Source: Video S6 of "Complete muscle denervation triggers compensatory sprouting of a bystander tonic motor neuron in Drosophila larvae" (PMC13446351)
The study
Most larval body-wall muscles receive one tonic and one phasic motor neuron. The authors kill or silence the motor neurons serving a group of dorsal-longitudinal muscles (1, 2, 9 and 10), spare the tonic neuron MN1, which normally innervates only muscle 1, and ask how MN1 and the muscles respond.

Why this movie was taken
It accompanies their muscle calcium recordings, but here the calcium sensor is in the neuron. Genotype: CQ ∪ Is-lexA > Aop-RPR; MN1-Gal4 > UAS-GCaMP6f. The cell-death gene reaper removes the neighbouring tonic neurons (MN2, MN9, MN10) and the phasic MN-Is; MN1 expresses GCaMP6f (green, brighter when calcium rises). The larva is intact and able to move; related recordings used third-instar larvae under a coverslip on agarose. There is one green channel, with no printed labels, clock or scale bar. The framing differs between the first and last frames (black bands appear), so the file may join more than one clip. Frame interval and magnification are not stated for this movie.

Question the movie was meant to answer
Does calcium in the MN1 axon and its terminals change over time, and how does any change relate to movement of the body segments?

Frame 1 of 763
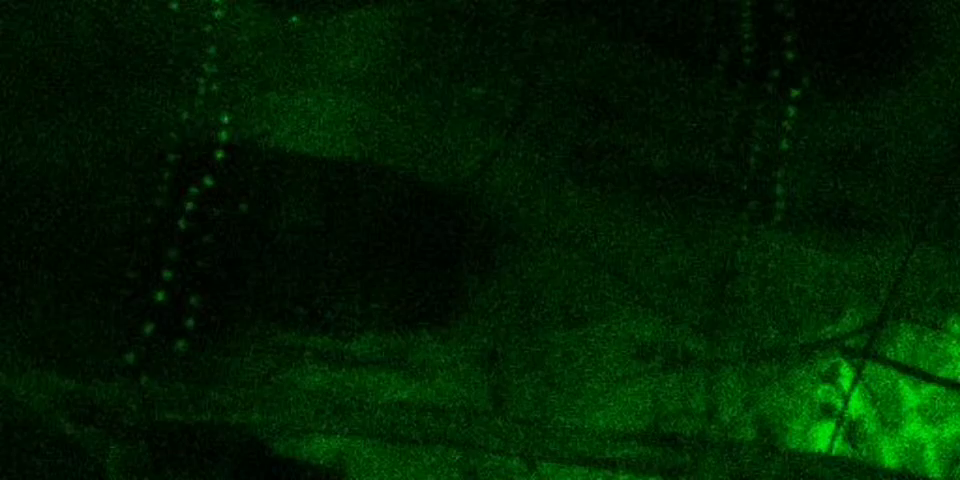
MN1 is a tonic glutamatergic motor neuron that sends its axon from the ventral nerve cord to muscle 1, a dorsal-longitudinal muscle, once per hemisegment. In normal crawling, central circuits fire these neurons in sequence along the body. Spikes open voltage-gated calcium channels in the boutons, glutamate is released, and the muscle shortens its segment. Here reaper is meant to have removed MN2, MN9, MN10 and MN-Is, leaving MN1 as the surviving input to this muscle group. GCaMP6f tests whether MN1 is still recruited and whether its calcium rises are timed to segment contraction.

At this moment the larva shows no clear MN1 calcium signal: most of the body wall is dim, and no continuous bright axon stands out. Paired rows of puncta recur at two levels along the body. They could be boutons, but their even spacing and their course across the body axis fit cuticular denticles or hairs near segment borders better. If so, they mark segment position. Air-filled tracheal branches probably make the dark forked lines. The bright, mottled tissue beneath them is too broad for a motor terminal, so it is probably fat body or gut autofluorescence. One frame cannot show whether MN1 is resting or out of focus, or whether the segments are moving.

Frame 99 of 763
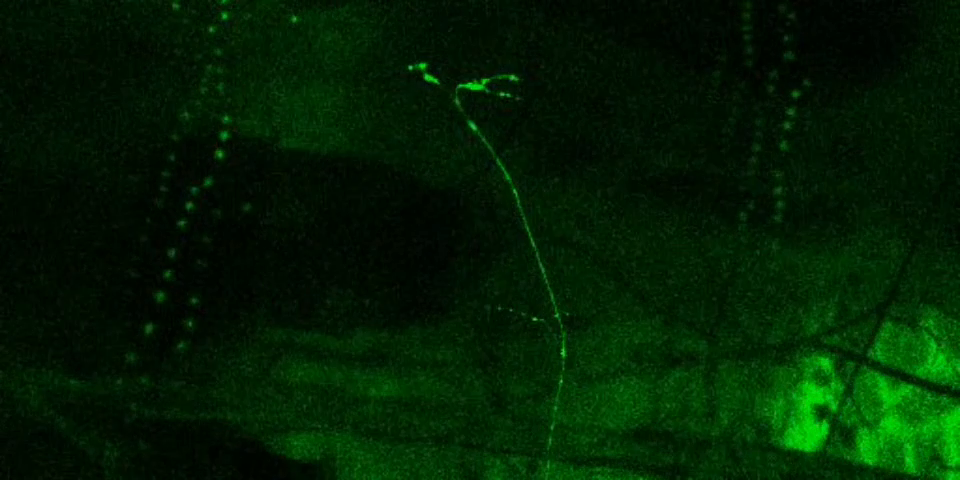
MN1 has switched from quiet to active: calcium rises in its terminal arbor, then in the axon. All boutons, at most specks through frame 33, pass half their peak by frame 35 and are near it by 45, while the axon is still almost dark. The axon reaches half its peak only around frames 60–75 and is strongest near 89. The unmoved surroundings and those earlier specks argue against a focus change, so the earlier dim view was a resting neuron. Boutons probably lead because calcium channels cluster at their active zones, whereas the axon has fewer and builds calcium slowly during repeated spikes. The sustained signal fits prolonged tonic firing, although slow GCaMP6f decay hides single spikes.

A beaded side branch lights up too, so it belongs to MN1 or another labelled neuron; whether it contacts muscle is unclear. By frame 99 it and the outermost boutons are just beginning to dim, so the drive may already be weakening.

The segment-border rows keep their spacing to within about 0.5%, so MN1 activity has not yet visibly shortened this segment; firing may be too weak, or the larva held too firmly. Fat body and tracheae start sliding along the body axis only after about frame 85, reaching about 3% of a segment length. This begins long after MN1's calcium rise and is probably driven by contraction elsewhere.

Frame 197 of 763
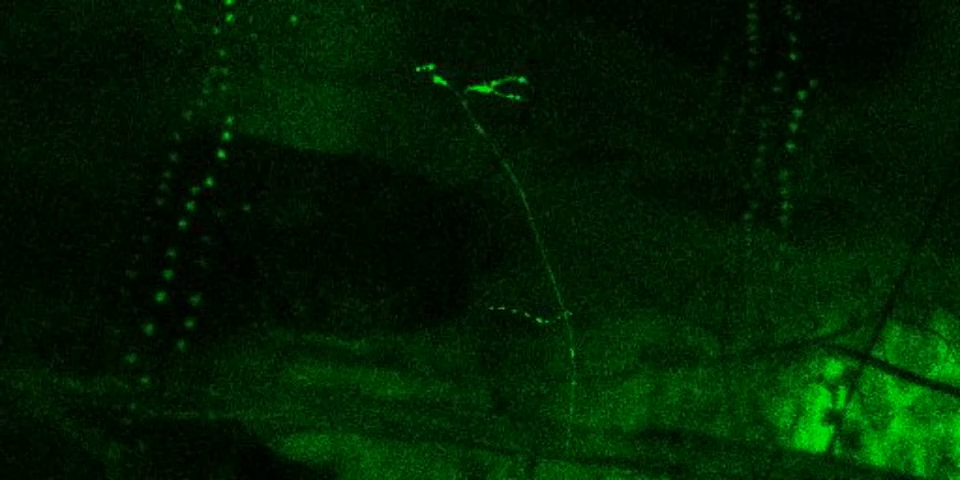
MN1 fires in separate bouts: calcium from the first episode clears, then a second begins. The side branch and outermost boutons fall to half first, by about frame 110; the axon follows at about 110–145, and the largest swelling last, near 155. Clearance therefore seems to follow compartment size, not terminal versus axon: thin processes probably have more pump-bearing membrane for their volume. The largest swelling's near-ceiling brightness may exaggerate its delay. By frame 189 all boutons light together again, and at 197 the axon is still much fainter, repeating the terminal-first rise and supporting calcium entry mainly at release sites.

The beaded side branch vanishes during the quiet phase and returns with the terminals, ahead of the axon. It therefore behaves like a string of boutons, probably MN1's own, although a co-active labelled neuron remains possible.

As the first bout fades, fat body and tracheae slide along the body axis by up to about 10% of a segment length, farthest near frame 137, and are mostly back by 171. A short bright process beyond the segment border comes into view meanwhile. Border spacing changes by only about 1%, and the axon shifts little, so contraction elsewhere has probably moved loosely held deep tissue. As the second bout begins, the lower axon slides the opposite way, by about 3% of a segment length at frame 197.

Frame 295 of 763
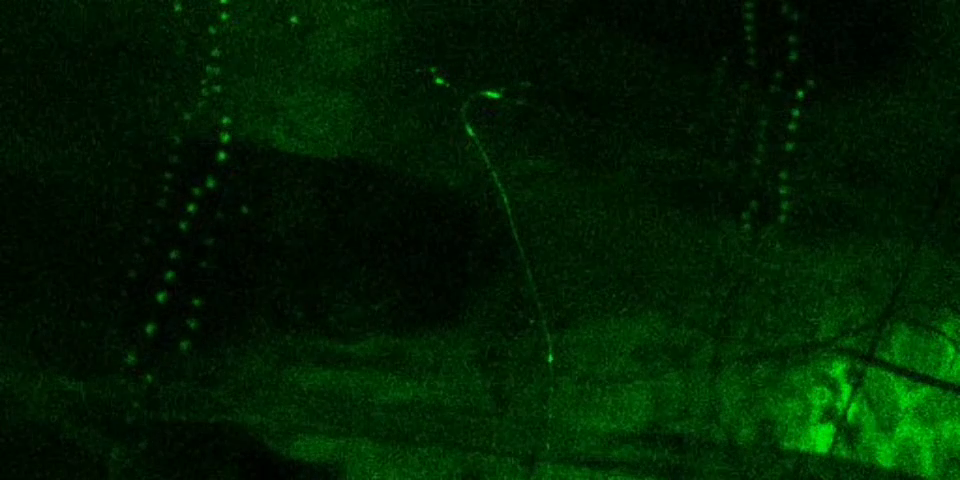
MN1 completes its second calcium bout, and the sequence repeats: terminals rise first, the axon fills in about 20–30 frames later, then fine endings clear before the axon. The axon is strongest around frames 250–265. The beaded side branch is already fading at frame 262 and nearly gone by 279, along with the thin distal boutons. At frame 295 the axon is dimmer but visible, and the thickest terminal swellings remain brightest. Small compartments clearing first supports my guess about pump-bearing membrane relative to volume, although tissue movement could also carry fine branches out of focus. MN1's firing has probably slowed or stopped.

This time a small movement accompanies the bout. The lower axon stays displaced by about 4% of a segment length while the boutons are bright. One segment border is drawn toward the other, cutting their spacing by about 2.5% between frames 189 and 257. Axon and border both move back as calcium falls, mostly at frames 265–299, while the terminals move far less. MN1-driven shortening and relaxation of muscle would explain this, but neighbouring segments could also be pulling. The first bout brought no such shortening, so MN1 calcium and segment length are not tied one to one. Freely crawling third-instar larvae shorten a segment by about half (PMC9199175), so this is far from a full contraction.

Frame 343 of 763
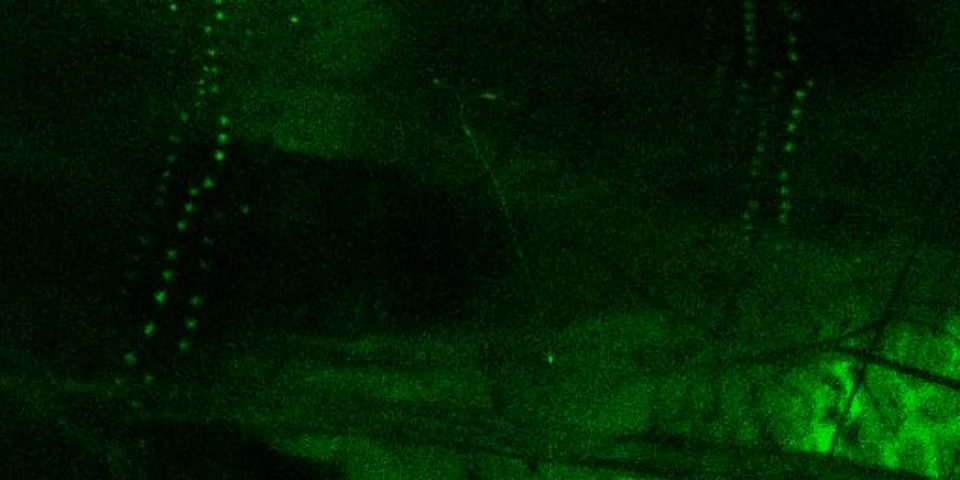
MN1 falls back toward rest after its second bout. Calcium declines steadily with no rebound, so firing has probably stopped and pumps and exchangers are clearing what remains. The distal terminal swelling is already weak by frame 311, while the larger one next to the axon's bend lasts longer but is only a faint streak by frame 343. The axon dims over the same period: its stretch nearest the nerve root is barely visible by frame 327, and only the stretch near the terminals can still be traced at frame 343. That part may simply lie deeper, so the uneven fading need not mean faster clearance there.

One point along the axon outlasts its neighbours, although it dims too. It could be a varicosity that holds calcium or more sensor, or a bend seen end-on.

The segment-border rows now gain only about 0.5% in spacing, and the axon hardly moves after frame 300. The relengthening that came with the falling calcium is therefore almost finished while the boutons still hold residual signal, as expected if slow clearance and GCaMP6f decay outlast the pull on the segment.

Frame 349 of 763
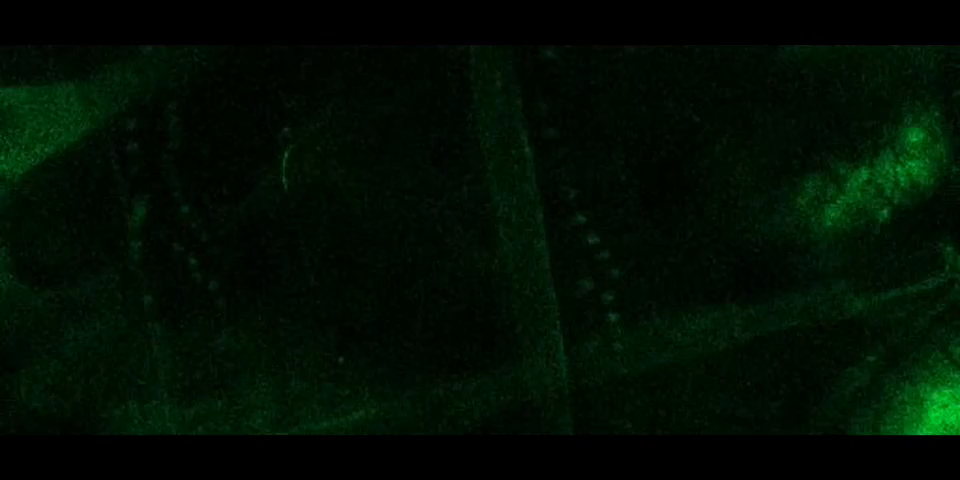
The recording now shows a different field, either another larva or another body region, so the change since frame 343 is not a biological event. Borders, tracheae and deep tissue are all replaced at once, which no muscle contraction could do. The first clip therefore ends with MN1 close to rest but still faintly visible, and its brightness cannot be compared with this one.

In the new field MN1 is probably near resting calcium. Only a short, curved, thin process stands out between two segment borders, again marked by rows of cuticular puncta, and no long axon or beaded arbor can be traced. It could be a terminal stretch or a piece of axon that happens to lie in focus; a calcium rise would help tell which. The broad, faint bands along and across the body have the width of muscle or tracheal trunks rather than of a single axon. These border rows give a fresh reference for judging whether segments shorten when MN1 next fires.

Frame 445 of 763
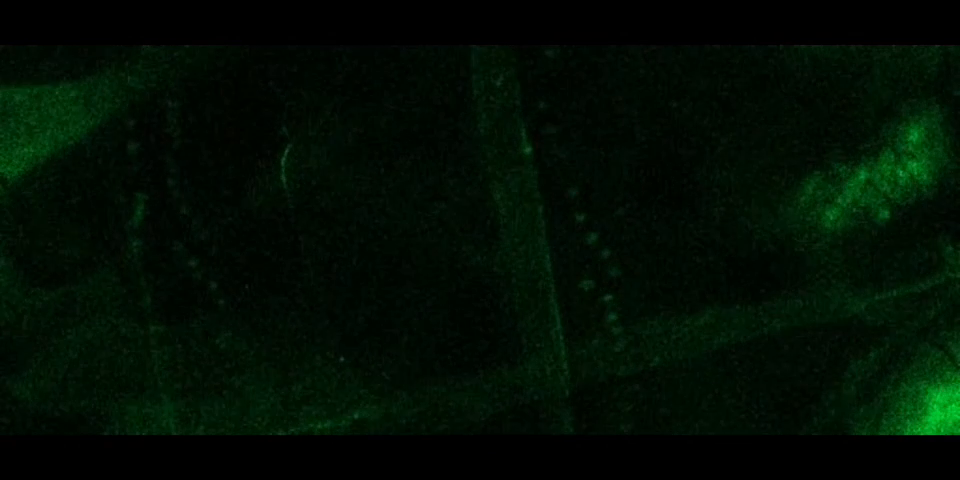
MN1 shows no calcium rise in this field, and the larva does not move: the segment-border rows, the broad bands and the deeper tissue all hold their positions. The short curved process keeps nearly the same brightness, varying no more than the noise. Taken together, the quiet frames show that it is not isolated: a very faint axon runs on from it toward the nerve root, with a dim fork at its other end and one weak punctum near the root. The process is therefore probably MN1's own axon just below its terminal arbor, seen at baseline GCaMP6f, rather than cuticle or trachea. Because the surroundings stay in focus, the steadiness fits a neuron at rest.

If the two clips share a frame rate, this silence lasts longer than the whole rise from quiet to a bright axon in the first clip. MN1 is therefore probably not being driven by its central circuits here, rather than caught between spikes. Silence alongside still segments is compatible with activity tied to movement, but without either a bout or a contraction it cannot test that link.

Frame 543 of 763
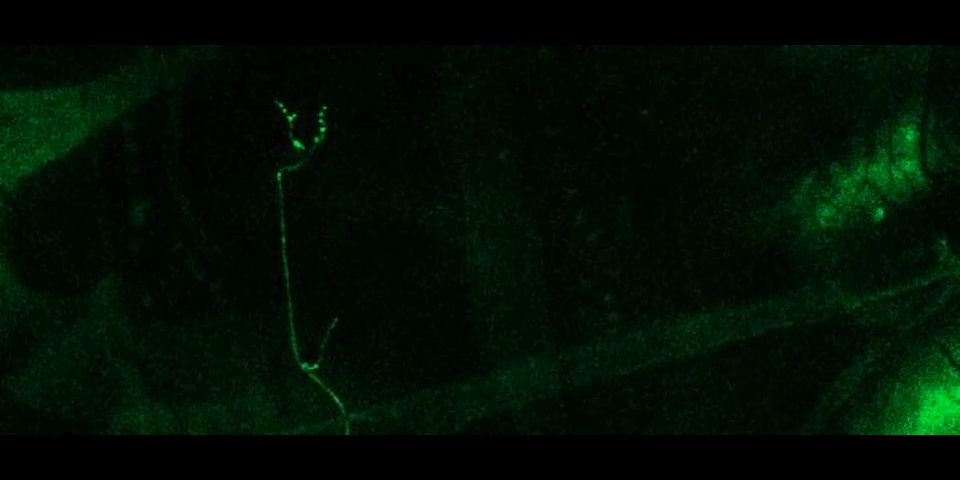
MN1 switches from rest into a new bout: calcium rises in the forked terminal arbor first, then fills the axon. Puncta at the base of a side branch near the nerve root brighten by frame 467; the arbor appears at 471 and is fully bright by 475. Most of the axon reaches half its strength later, by about 480–510, and stays bright at frame 543. This repeats the terminal-first order of the other clip, as expected if calcium enters mainly at release sites. The curved process seen at rest is continuous with the axon at its bend.

A fainter beaded arbor in the neighbouring segment is visible from about frame 497, peaks near 509 and is almost gone by 543. It is probably that segment's MN1, recruited later and more weakly or briefly, although focus could contribute.

Tissue moves exactly as the bout starts. Between frames 461 and 475 the lower axon and the transverse band slide away from the neighbour by about 6% of the distance between the two arbors, and stay there through 543. Border spacing hardly changes. The band also blurs, so tissue shifted in depth and may have brought the arbor into better focus; but the axon keeps brightening long after this, so the calcium rise is real. The slide starts by 467, as the first puncta brighten, so MN1's muscle or others recruited with it could cause it.

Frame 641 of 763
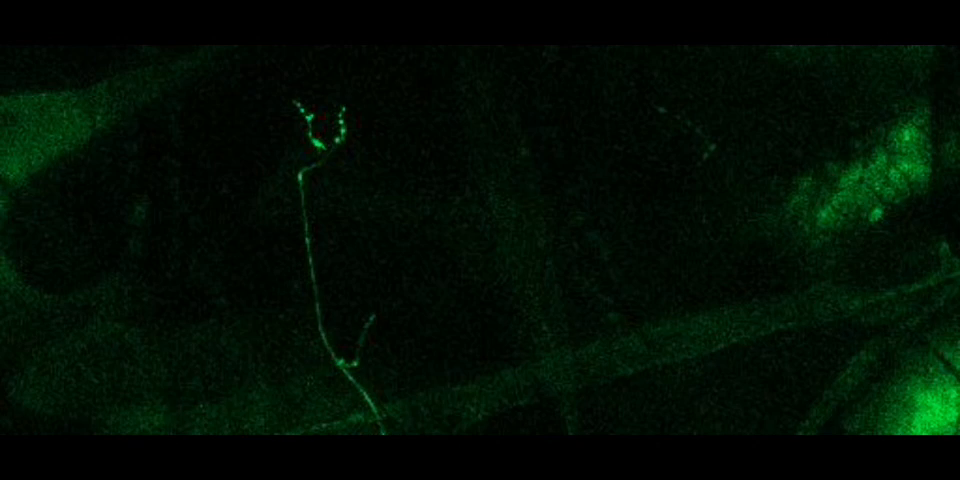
Neighbouring segments now run their MN1-labelled neurons on different schedules. The first MN1 holds calcium high in its boutons throughout, with only modest dimming of its axon and side branch, so it is probably still firing. The neighbouring arbor, dark at frame 543, returns faintly by 559, is brightest around 592–608 in two terminal branches, and is nearly gone by 641. Its thin axon fills in after its boutons and still shows at 625 as they fade, so this is a real calcium bout rather than focus alone. Overlap between adjacent segments also occurs in restrained larvae running normal waves (PMC12067288), so overlap alone does not rule out a wave. But the neighbour has now fired twice within one long bout of the first MN1, which a single passing wave would not explain.

From about frame 547, just before the neighbour's calcium rises, the first MN1 slides toward that segment, its nerve-root end moving about twice as far as its terminals. This mostly undoes the displacement that came with its own bout, although its boutons stay bright, so the tissue position does not simply follow its calcium. Nor does it reverse as the neighbour fades by 641. Cuticular puncta stay put, so muscle and nerve probably shift beneath held cuticle. The two arbors move together and approach by only about 1%, so shortening between them remains unproven.

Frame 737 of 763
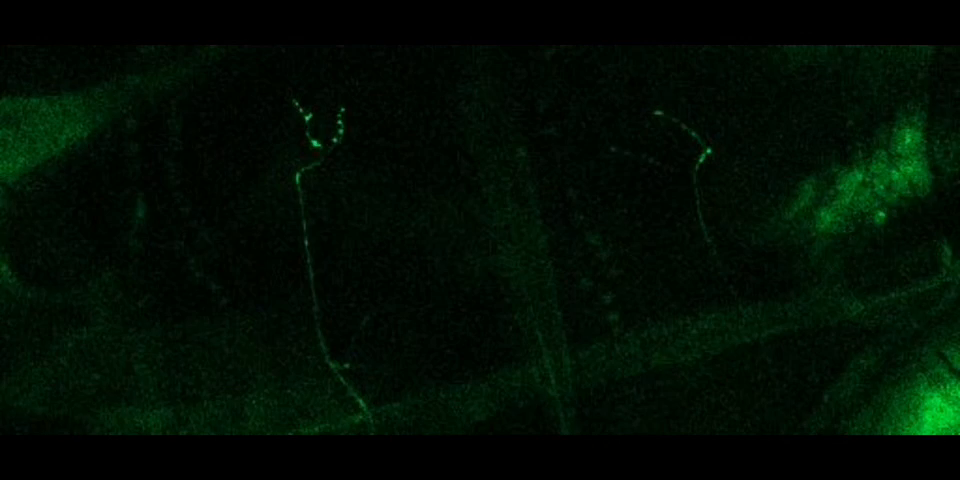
The neighbouring segment's MN1-labelled neuron fires its strongest bout yet. From near darkness, its boutons in both terminal branches and its nearest axon brighten by frame 673. Calcium then fills nearly the whole visible axon by 689–705, and falls by 737, with the second branch almost gone. The deeper axon drops out early too, perhaps because it has less calcium or leaves focus, while the thick boutons where the branches meet last longest.

The first MN1 stays active across this whole bout, so the two segments are driven with different patterns. By frame 737 its axon dims and its side branch nearly disappears while the main boutons remain bright, probably an early sign of slower firing.

Tissue again shifts during the neighbour's bout: the first MN1's nerve-root end moves about another 3% of the arbor spacing toward that segment by the peak, its terminals about half as far, and both go back past their start by 737 as calcium falls in both neurons. Muscle pulling and relaxing beneath held cuticle would explain this reversal. Yet the larger slide before it was never undone when the neighbour went quiet, so position does not follow the neighbour's calcium consistently. The arbors change spacing by no more than about 1%, so the contracting muscle could lie farther along the body.

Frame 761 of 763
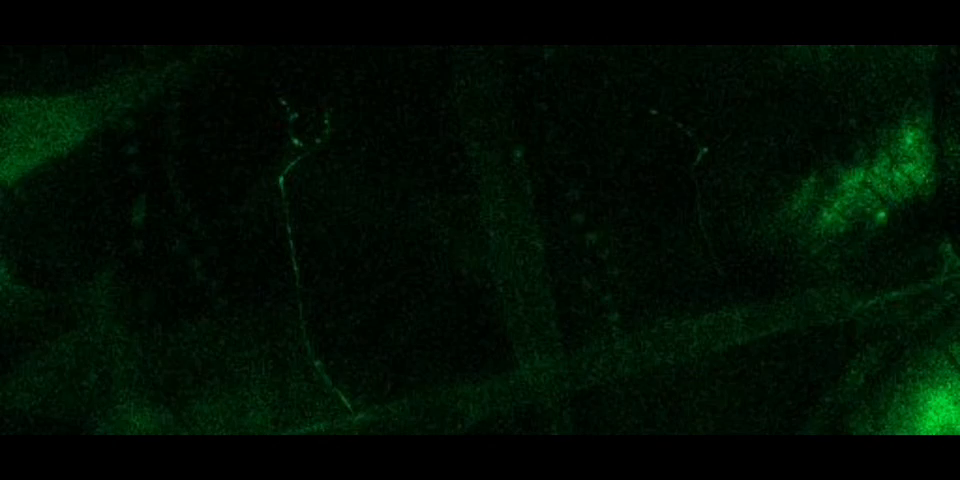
Both MN1-labelled neurons now wind down, so firing has probably slowed or stopped in the two segments. The first MN1's boutons lose most of their brightness while its axon, especially at the bend, dims less and its root side branch disappears. Its neighbour's second branch is gone by about frame 749, leaving weak boutons and a thread of axon. The finest branches thus clear first again, while the axon and the thickest boutons fall on similar schedules, with residual calcium still present near the movie's end.

As calcium falls, the first MN1 slides away from its neighbour, terminals and root end by similar amounts, while the neighbour moves much less and the cuticular puncta nearly hold. The arbors separate by about 3% of their spacing, after changing by no more than about 1% through the neighbour's bouts. Muscle relaxing and lengthening between them would explain this, though a pull from beyond the first segment could too. The first MN1 also moved this way when its bout began, so the same direction of movement comes with both rising and falling calcium. The movie shows MN1 bouts clearly, but links them to movement only by timing, without a full segment contraction.

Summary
MN1 is a motor neuron: central circuits make it spike, calcium enters mainly at its boutons, and released glutamate excites muscle. Reaper was expressed to remove its neighbours; their loss cannot be checked here because only MN1 carries the sensor. Frame interval is unknown, so times are frame numbers; the picture changes only every four to six frames, which limits their precision.

In the first clip (frames 1–343), MN1 rested until about frame 34, then fired two bouts. Boutons were bright by frame 45 and the axon by 66–99; both were faint by 181. The second bout began at about 189, its axon peaked around 250–265, and calcium was nearly cleared by 343.

A different field began by frame 349. Its MN1 was quiet through 461, bright in the boutons by 475, and active until it declined at 737–761. The neighbouring segment's labelled neuron, probably also MN1, fired briefly near 510, again at 559–625, and most strongly at 673–705. Boutons rose before axons; on the fall, the finest branches cleared first and the thickest boutons last or nearly so. Tissue slid beneath nearly fixed cuticle.

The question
The movie answers the first half clearly and the second only partly. MN1 calcium changes over time: axon and terminals go from nearly invisible to bright and back (frames 1, 99, 181, 250–265, 343), and again in the second field (445, 543, 761). MN1 therefore remains able to be recruited in this genotype.

Movement accompanies some bouts, but not by one rule. In the first clip the first bout left border spacing nearly unchanged, although deep tissue slid by about 10% of a segment as calcium fell (about 85–171). The second bout came with about 2.5% shortening between borders and a 4% axon shift, both undone as calcium fell (265–299). In the second field, nerve and deep tissue shifted by about 6% of the arbor spacing as MN1's bout began (461–475), then returned while MN1 was still bright (547–641). They shifted slightly toward the neighbour and back with its strongest bout (655–737). This fits muscle pulling, but does not establish cause. No full segment contraction or crawling wave appears; freely crawling larvae shorten a segment by about half (PMC9199175). Without controls, the movie cannot show whether MN1 activity is altered.

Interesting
1. Boutons lead the axon in rise, but clearance seems to follow size: side branch and outer boutons first, then axon, with the largest swelling last in the first clip. Calcium channels at release sites, and faster extrusion from thin processes, could explain this. The rise order is fairly certain, the fall order less so because the brightest boutons are near the display ceiling; the mechanism is a guess. In other Drosophila motor terminals, inhibiting the plasma-membrane calcium pump PMCA slows the decay and blocking mitochondria lengthens it (PMC5818553). Faster volumetric imaging with a calcium-insensitive red marker, and reducing PMCA in MN1, would test this.

2. A beaded side branch, well below the main arbor in both clips, rises with the terminals. It could be an extra MN1 contact, perhaps on a vacated muscle, or normal anatomy or another labelled neuron. A published MN1-Ib driver is largely restricted to the neuron serving muscle 1 (PMC7424871). The paper's muscle movie of this ablation is labelled as having all four muscles active, whereas the matching movie with acute silencing is labelled muscle 1 only. Both favour an extra contact. I am confident it is active, unsure of its target. Staining for boutons, glutamate receptors and muscle, compared with controls, would tell.

3. Neighbouring segments fire overlapping bouts of unequal length. This could mean bracing against restraint, or altered drive after neuron loss: weakening transmission in other larvae lengthens tonic bouts and increases overlap between segments (PMC12067288). The mismatch is clear, the cause unknown. Dual imaging of MN1 and muscle calcium across several segments, in ablated and control larvae crawling freely or restrained, would separate these.

